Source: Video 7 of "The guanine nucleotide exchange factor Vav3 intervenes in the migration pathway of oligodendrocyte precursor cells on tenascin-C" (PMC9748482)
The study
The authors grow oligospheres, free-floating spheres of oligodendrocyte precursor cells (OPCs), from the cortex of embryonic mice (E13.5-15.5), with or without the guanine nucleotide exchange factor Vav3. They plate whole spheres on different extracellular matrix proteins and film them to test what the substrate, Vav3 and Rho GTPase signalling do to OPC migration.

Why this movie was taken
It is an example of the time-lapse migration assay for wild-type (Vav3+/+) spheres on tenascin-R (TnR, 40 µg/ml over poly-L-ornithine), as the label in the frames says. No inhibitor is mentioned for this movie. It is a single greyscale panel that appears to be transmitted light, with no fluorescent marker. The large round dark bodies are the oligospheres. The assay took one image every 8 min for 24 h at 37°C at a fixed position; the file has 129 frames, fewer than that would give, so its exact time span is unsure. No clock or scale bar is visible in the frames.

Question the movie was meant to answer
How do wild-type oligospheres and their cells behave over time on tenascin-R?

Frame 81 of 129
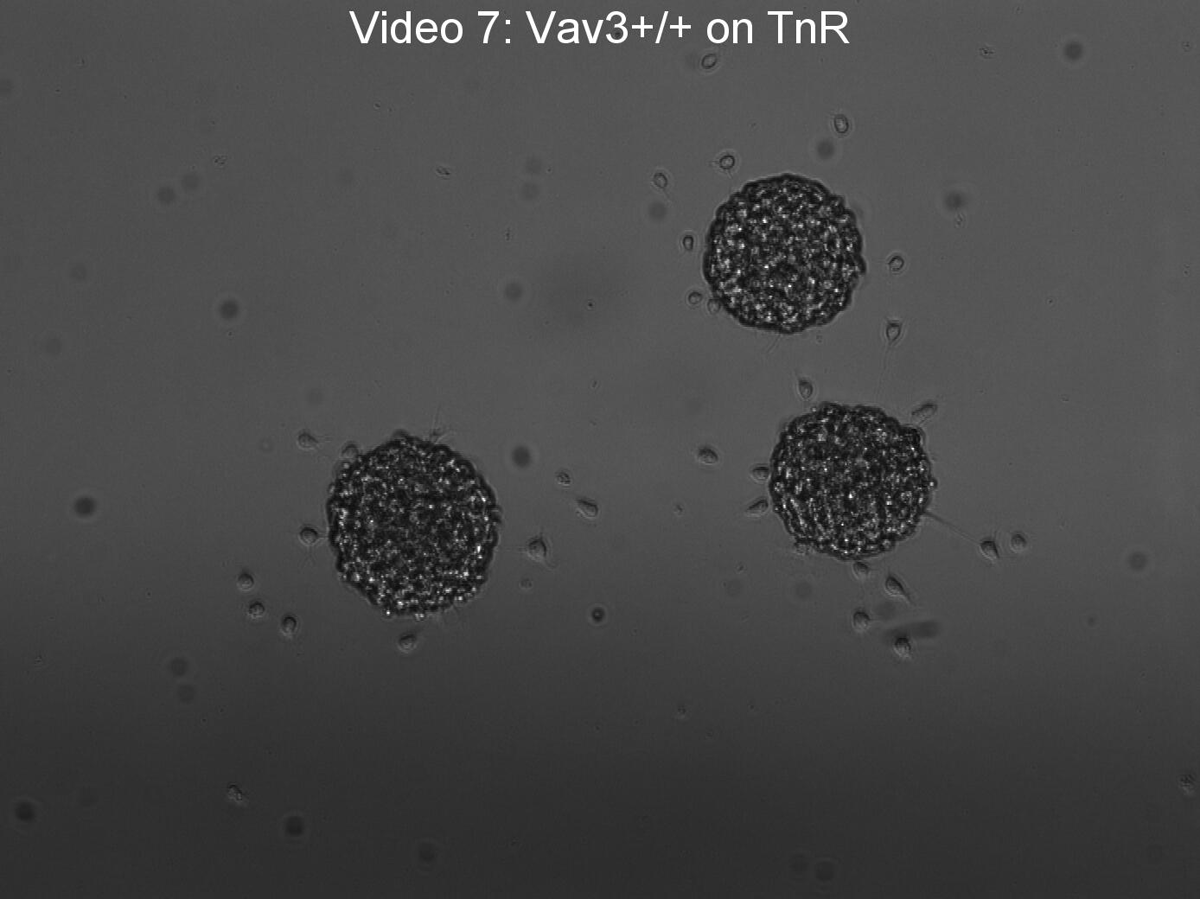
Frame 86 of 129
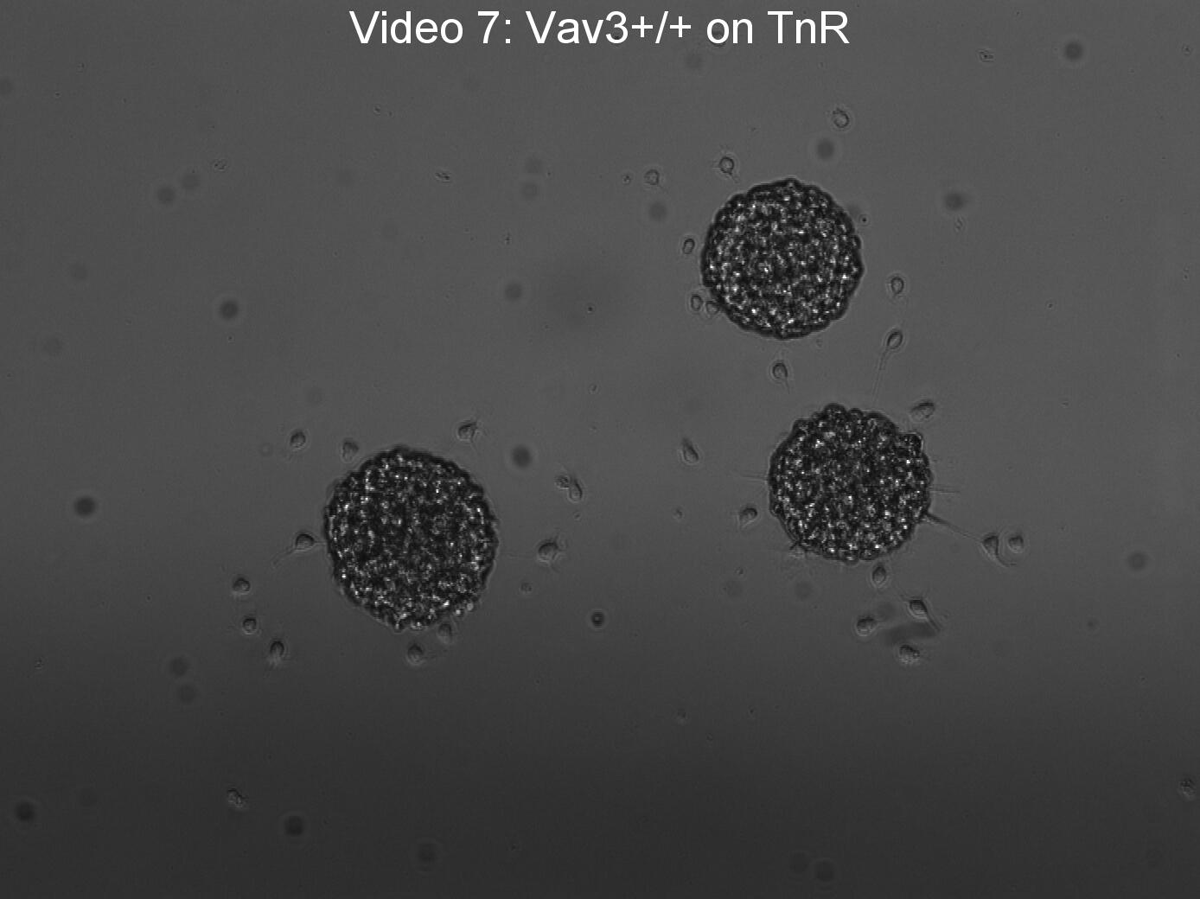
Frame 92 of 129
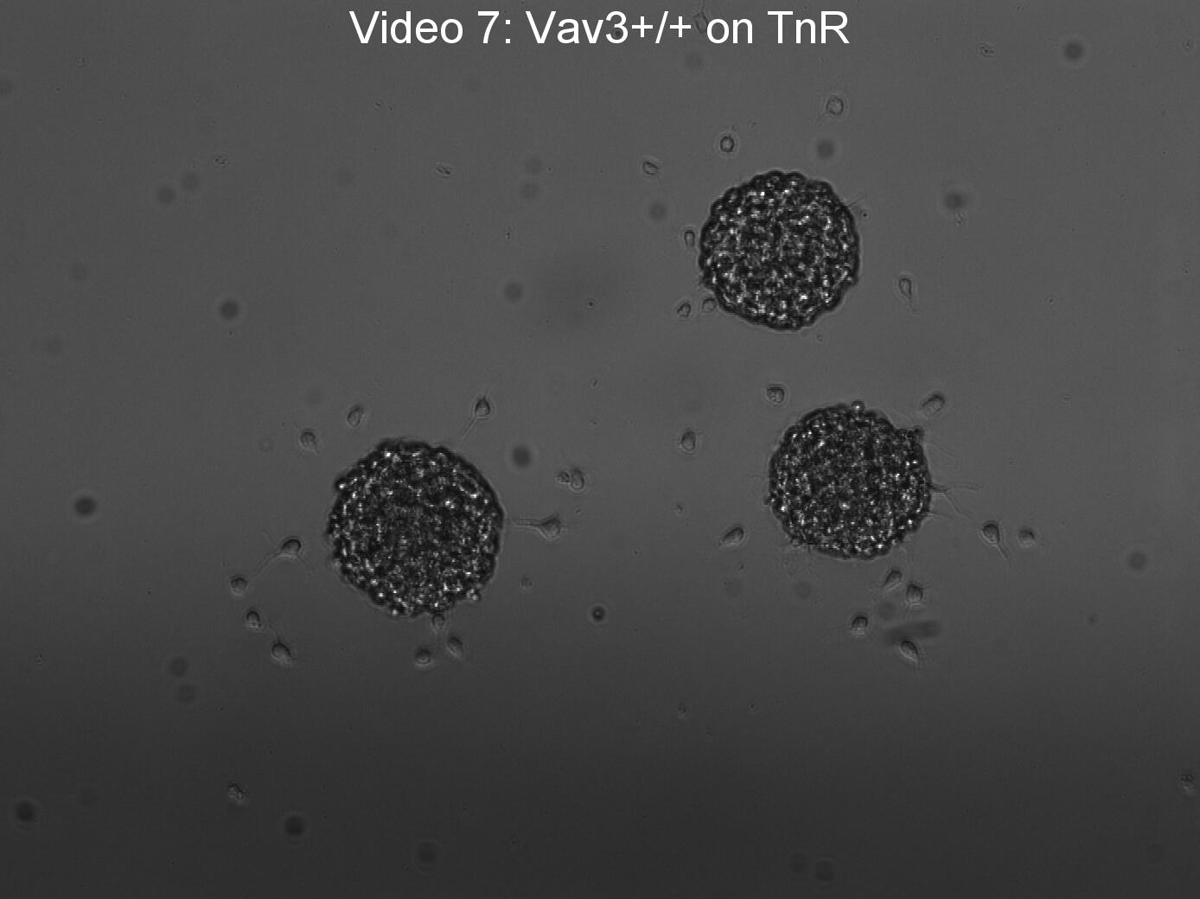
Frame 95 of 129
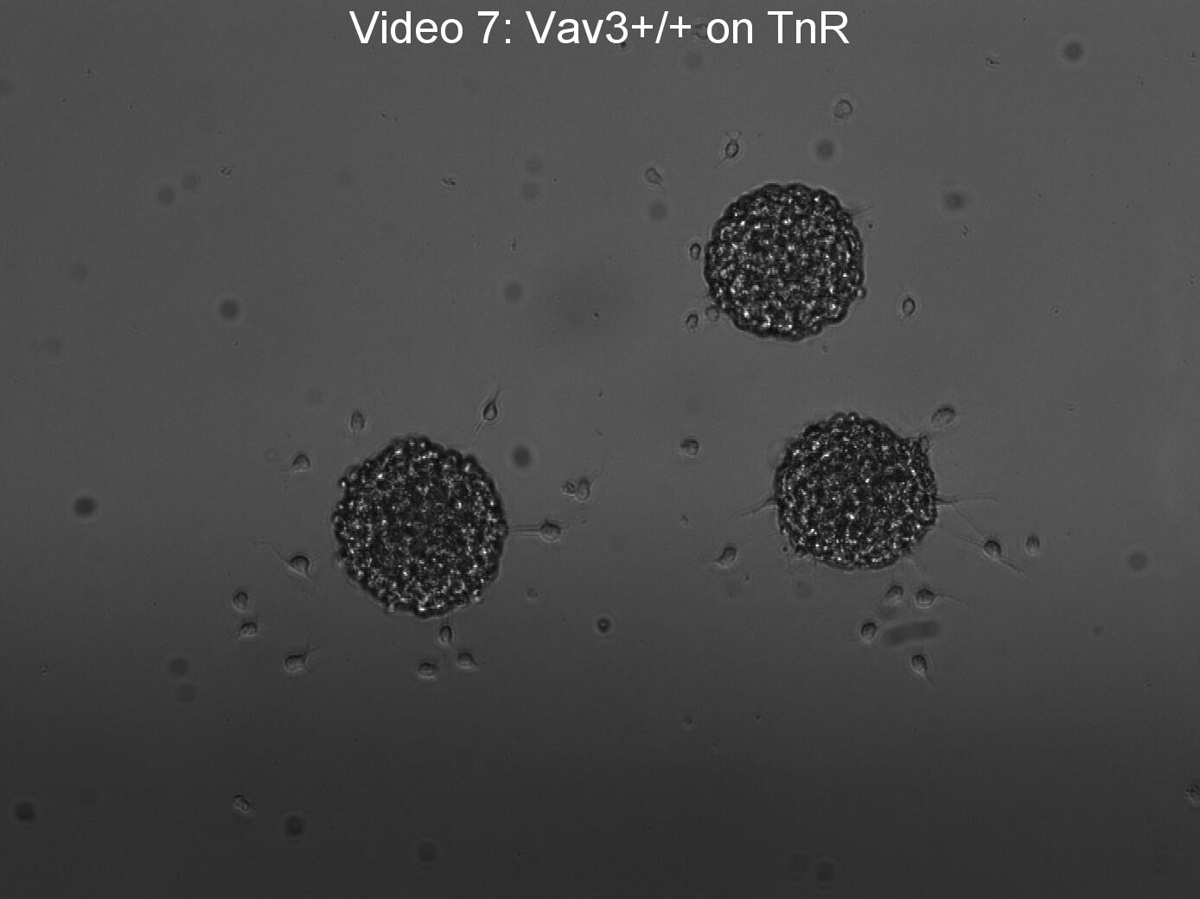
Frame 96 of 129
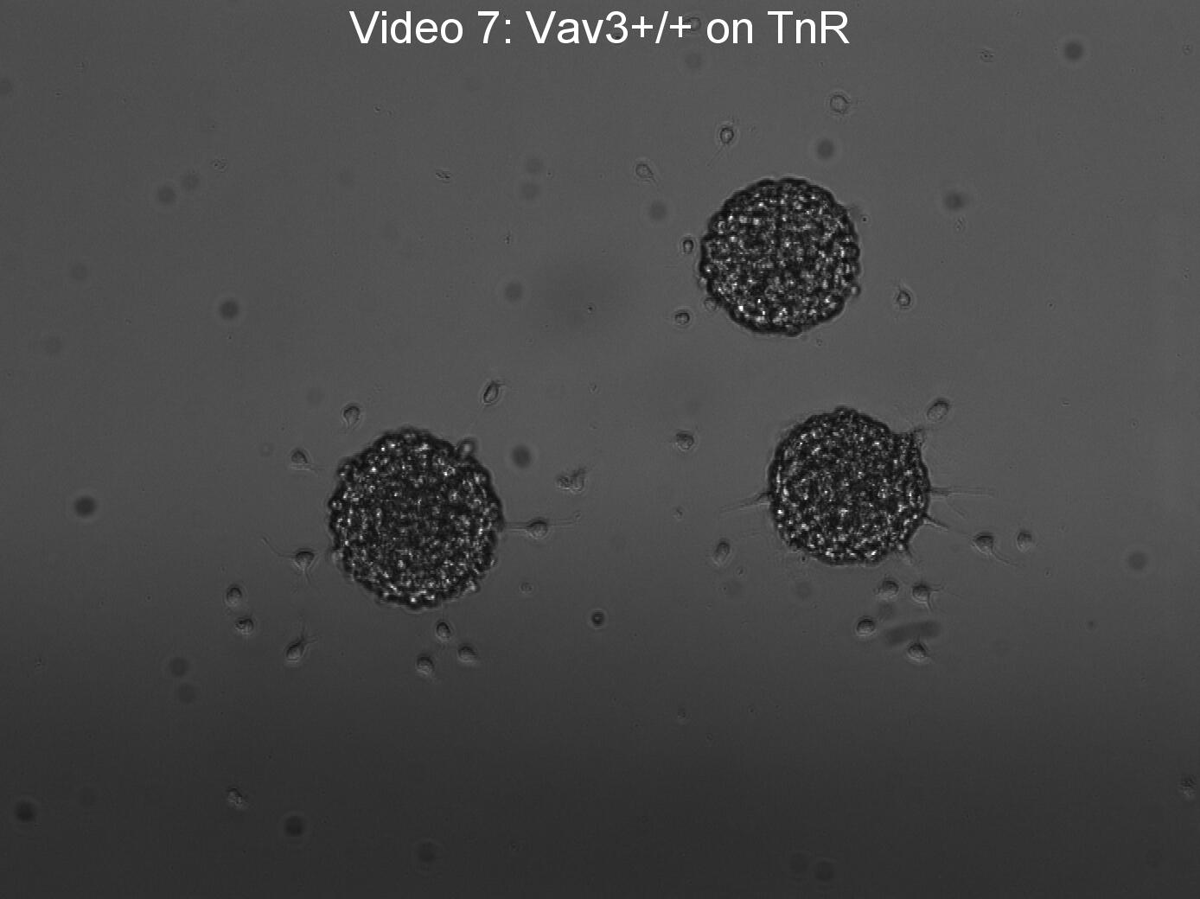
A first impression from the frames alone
Two emigrants appear to dock in turn at the same settled body. The body lies at a fixed place from frame 1, before any cell has left. One free OPC comes to rest against it by about frame 85, stays near it for many frames, then lies clear above it by about frames 107-110. A second cell, probably the one earlier tethered to the largest sphere, then sits against the body from about frame 112 to the end. The notes record only the first visit. Two long stops at one small object suggest it is a local trap, either as extra adhesive footing or as a dead cell being inspected or engulfed. In a sparse field, chance remains possible. Cell identities are followed across sampled frames, so the handover is probable, not proven.

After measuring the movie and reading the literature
Two migrating cells linger at one particle
Two different young brain cells crawling on a tenascin-R surface each reach the same stuck speck, one after the other, and stay beside it for roughly 20 frames, but stays this long also occur on bare ground, so a trapping effect is not shown.

Wild-type oligodendrocyte precursors leave their spheres on tenascin-R as scattered single cells. Between two spheres lies a granular object smaller than a cell, stuck to the substrate from frame 1, in focus with the cells and sharing the stage jitter of other settled specks. The first reader claimed that two emigrants docked at it in turn. That is right: 2 cells, 1 body, 1 movie.

Whether the body trapped them is not shown. The tests that would establish cause, beads against labelled dead cells, cannot be run on this film, and the dwell test that can be run did not clearly separate the body from bare ground. At random points away from particles, 23% of visits within 28 px last over 20 frames (14% within 20 px), and 5-13% of random sites near spheres receive two long visits at that radius, probably an underestimate because tracks break.

Cell A stays within 28 px for frames 84-106, then moves off. It never parks: it slides round the body, 38 px in 20 frames, more than 79% of free 20-frame displacements. Cell B, earlier tied to the largest sphere by fine fibres, is measured close for frames 103-112; by eye it stays against the body until about frame 127 and is nearly apart at the end. Both cells show a process towards the body before the soma arrives, but this was judged by eye.

At three settled particles in this movie, 3 of 4 or 5 visits were long: A, B and a third cell at a smaller speck. Chance gives that about 4-8% of the time by my arithmetic, but two of the three prompted the question; without them it is 1 of 2 or 3. In the tenascin-C movie 0 of about 4 contacts was a long stay, though one cell carried a particle away, so sticking is possible. PDL and laminin-2 movies could not be tested.

Eating is unlikely: the body keeps its place within a pixel and recovers its appearance between visits. That it is a dead cell is unproven.

The paper plots speed, halo and cell number; the text read and Figures 4-5 show no particle encounters. Nearest in print, cells spreading from aggregates clear substrate particles; also neural progenitors stick through filopodia and OPCs take up debris. What remains is one described instance. Ordinary slow wandering with at most brief sticking is best supported.

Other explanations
1) Local adhesive trap or attraction on an anti-adhesive substrate: 20%. For: three long stays; A's approach is faster (4.3 vs 2.7 px/frame, one cell); processes towards the body. Against: random-point dwell, short visit(s) at another speck, 0 of about 4 in TnC, A keeps moving while docked at 2.2 px/frame, near its earlier 1.9-2.7. 2) Pure chance with slow zigzag movement: 35%, counted within the ordinary 75%. For: same dwell tests. Against: A hugs and circles the body. 3) Engulfment or inspection of a dead cell: 5%. Against: body keeps size and place, and its template score recovers to 0.93-0.95 between visits at f105-109; scores of 0.61-0.87 late in the film reflect overlap by B, so a subtle late change is not excluded. 4) One cell only, or a different focal plane: excluded.

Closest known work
Nearest: PMC5691206 (passages opened): cells spreading from aggregates meet and take up substrate microparticles. Same: cells leaving an aggregate meet settled particles. Differs: single OPCs, no uptake seen. Left as new: only a described instance of two OPCs visiting one body on tenascin-R without visible uptake. Others: PMC3367915 (passages opened): neural progenitors stick through filopodia or membrane in about 5 s, irreversibly, in an optical trap. PMC11263107 (review, passages opened): cultured rat OPCs phagocytose myelin debris and astrocyte membrane. PMC9889886 (passages opened): OPCs ingest axon pieces in cortex. PMC8766310 (review, passages opened): OPCs retract and turn away from other OPCs. PMC13542502 (passages opened): contact with neuroblasts speeds OPCs. PMC5903643 (passages opened): model of OPC self-repulsion.

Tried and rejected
Different focal plane: rejected. Stage jitter or repeated frames: jitter up to 9 px corrected, no duplicates. Body dragged or consumed: offset at most 1 px, within error. Full arrest on docking: rejected, A keeps sliding. Tracker limits: B's track ends at f112 on merging with the body; the track at the (740,573) speck also ends at f112 inside 28 px, so 13 frames is a lower bound from tracking, though by eye the cell is clearly away by f116. Tracks include dust, removed by a filter and hand list. The double-visit control is weakened by broken tracks, so a censoring-aware dwell comparison was added. Not run: direction of processes against chance; dwell with beads or labelled dead cells (impossible here).

